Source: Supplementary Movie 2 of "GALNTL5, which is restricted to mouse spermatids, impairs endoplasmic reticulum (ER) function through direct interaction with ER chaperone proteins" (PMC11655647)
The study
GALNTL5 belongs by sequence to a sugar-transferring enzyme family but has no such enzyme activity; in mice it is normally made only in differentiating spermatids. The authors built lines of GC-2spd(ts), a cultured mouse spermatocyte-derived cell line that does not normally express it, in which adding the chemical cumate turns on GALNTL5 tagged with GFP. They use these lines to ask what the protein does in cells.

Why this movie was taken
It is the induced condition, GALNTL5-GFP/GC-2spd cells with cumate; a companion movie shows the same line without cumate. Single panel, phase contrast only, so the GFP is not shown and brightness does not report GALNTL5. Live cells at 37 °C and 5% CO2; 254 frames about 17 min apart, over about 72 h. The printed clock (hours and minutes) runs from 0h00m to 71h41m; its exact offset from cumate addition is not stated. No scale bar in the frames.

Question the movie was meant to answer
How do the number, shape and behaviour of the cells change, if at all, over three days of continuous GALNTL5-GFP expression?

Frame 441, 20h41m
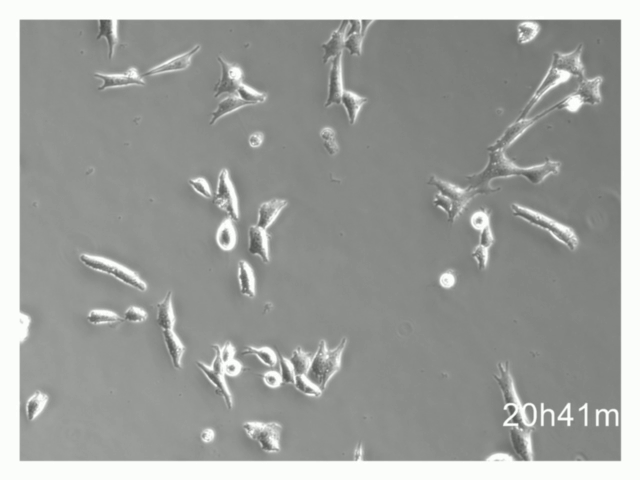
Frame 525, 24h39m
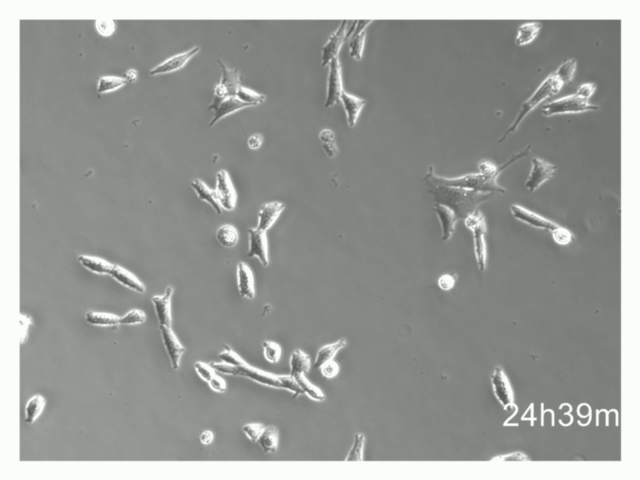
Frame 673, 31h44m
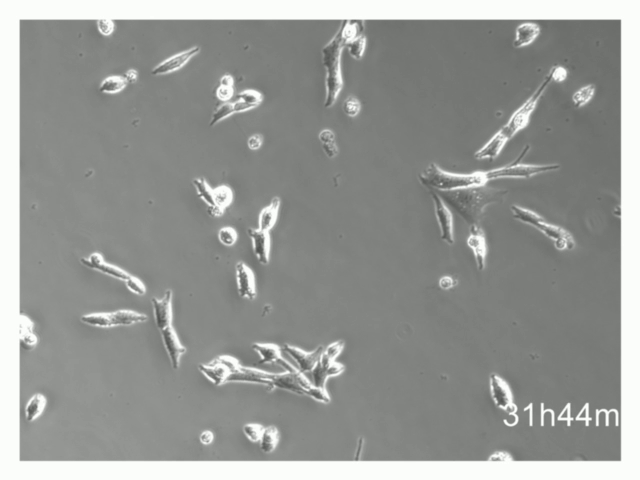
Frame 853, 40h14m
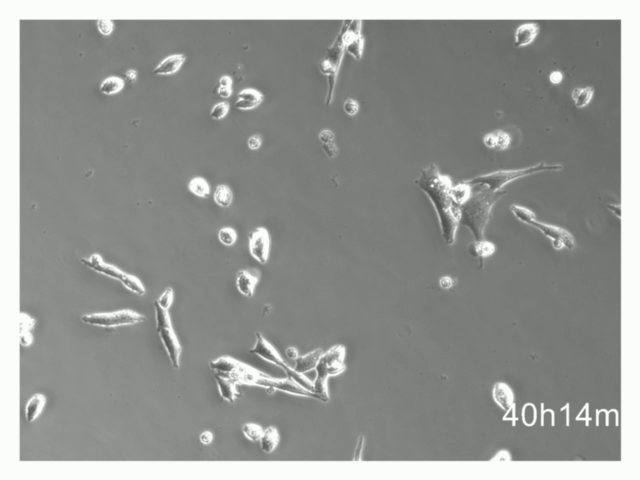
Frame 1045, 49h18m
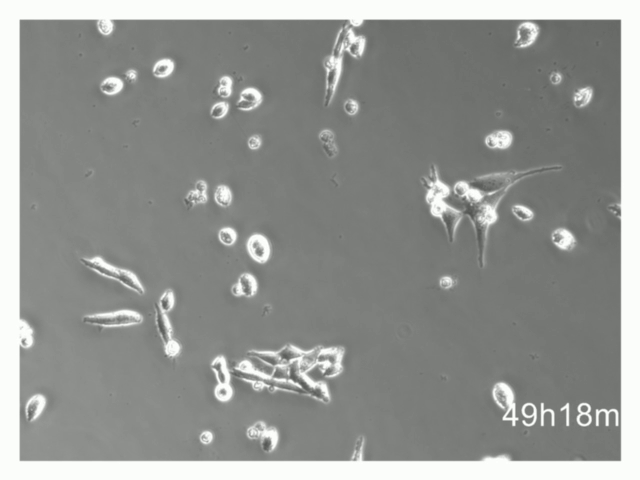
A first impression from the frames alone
Two fates under the same inducer: contiguous groups keep dividing while most scattered cells round up. Seen: after about 40h, clear respreading after rounding is almost confined to the lower cluster and the flat group, and both stay interlinked to the end. Most cells elsewhere become compact or collapse, although a few isolated spindles also persist. Established: inducible transgenes can be silenced or vary between related cells, and cell contact can support survival. Inference: the groups are either low-expressing families or are protected by contact. The mean response would then hide a switch-like threshold. Phase contrast shows no GALNTL5 level, so these explanations cannot be separated here.

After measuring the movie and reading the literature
One cell clump outlasts a toxic induced protein
When cultured mouse cells are forced to make a toxic sperm-cell protein, most shrivel within three days but one clump stays spread; touching neighbours does not explain it, since other clumps die, and whether that clump makes less of the protein could not be tested.

The test that would settle this finding, GFP and fate in the same cells, cannot be run on this movie, which is phase contrast only. What follows is one field plus an indirect test in Movie 3.

Turning on GALNTL5-GFP shrivels most cells within three days, as the authors report. The first reader noticed that the loss is uneven and proposed that touching groups survive. The unevenness is real: at 71h41m the lower cluster is still a spread sheet among rounded remains, and about four cells there, and one in the flat group, round and respread between 42 and 50 h.

Two parts fail. First, continued division: after about 50 h I find no division in the lower cluster by detector or by eye. The detector finds 129 transient rings over 52-71 h in the far denser uninduced movie, though these were not individually checked. The flat group is partly failing by 70 h. Second, contact: of four touching groups, one stays spread, one partly, and two are lost, as is the upper-right arm; a lone spindle survives. In Movie 3 contiguous central groups all collapse. Survivors that divide locally also make a clump, so grouping may be a result of survival.

Movie 3 shows GFP. Among 22 cells, brighter ones at 24-25.5 h rounded up earlier (rho -0.58 to -0.66), and contacts explained little (+0.33, p 0.13). This is weak evidence. Split in halves it is 7 of 11 brighter against 4 of 11 dimmer cells round by 37 h. Area-integrated brightness gave no association at the first time point (-0.17, p 0.45). With contacts, distance and area controlled, only two of four time points reach p below 0.05. The brightest cell lasted to 48 h, scoring was not blind, and none of the 22 cells escaped. Low brightness therefore goes with delay, not demonstrated survival.

My best explanation, at about even odds, is that expression differs between cells and families and sets how long they last. The episomal vector, with no cloning step described, makes this plausible, but cause and inheritance are untested. The halt in division argues mildly against complete gene loss in the clump; crowding could also explain it.

Mass rounding is absent in both controls. Fig. 1G prints the surviving cluster without comment, and the paper analyses averages. The nearest known result is shared sister fates independent of proximity in drug-treated cells (PMC6299096). What remains new is small: uneven group fates in one field and a weak brightness-timing association in 22 cells.

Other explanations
1. Contact protection (about 12%). FOR: the surviving cluster is contiguous; contacts versus rounding time in Movie 3 is rho +0.33. AGAINST: p 0.13, and +0.21 after GFP is allowed for (22 cells); 2 of 4 Movie 2 groups plus the upper-right arm are lost; contiguous Movie 3 groups die. Low power, so a small effect is not excluded. Mixing test not possible.

2. Lineage-shared state other than transgene level (about 18%). FOR: sister death times correlate independently of proximity in another system (PMC6299096). AGAINST: does not itself predict the GFP-timing association. Not separable here.

3. Complete loss or silencing of the gene in the lower cluster (about 8%). FOR: it stays spread. AGAINST: no division detected there after about 50 h, though crowding in a small clump could cause that too.

4. Chance in one field, with the clump a result of survivors dividing locally (about 8%). FOR: n is one surviving group. AGAINST: nothing measured excludes it.

5. Artefact (about 4%). Repeated frames are only the file's frame duplication, drift is small, and parental cells with cumate do not round en masse. Blue light may add to death in Movie 3.

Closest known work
Nearest opened: PMC6299096. In cisplatin-treated colon cancer cells, sister death times correlate (rho about 0.64), not owing to proximity. Same: fate need not follow neighbourhood. Differs: drug, and true lineages tracked; mine are not.
PMC11655647 (source, opened): same movies and death; reports averages only.
PMC1654148 (opened): cumate switch; clones vary in repression and activation, and in one induced clone 'most cells' show GFP. Differs: no toxicity or fate.
PMC6718399 (found, not opened): abstract says PERP induces apoptosis above a threshold level. Differs: other protein.
Left as new: only the weak association of early GALNTL5-GFP brightness with time of rounding (22 cells, one movie), and the uneven fate of groups in Movie 2. Searches showed no GALNTL5 dose-versus-fate report.

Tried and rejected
First ring template was mis-centred and found almost nothing even in Movie 1; refitted in a check. First Movie 3 segmentation failed (absurd areas), so a check's integrated values and area partials are discarded; redone in a check, outlines still approximate. Reading Movie 3's upper-right survivors as non-expressers was rejected because of uneven illumination. Mitotic duration was dropped: detector tracks break up. A switch-like threshold was not supported.

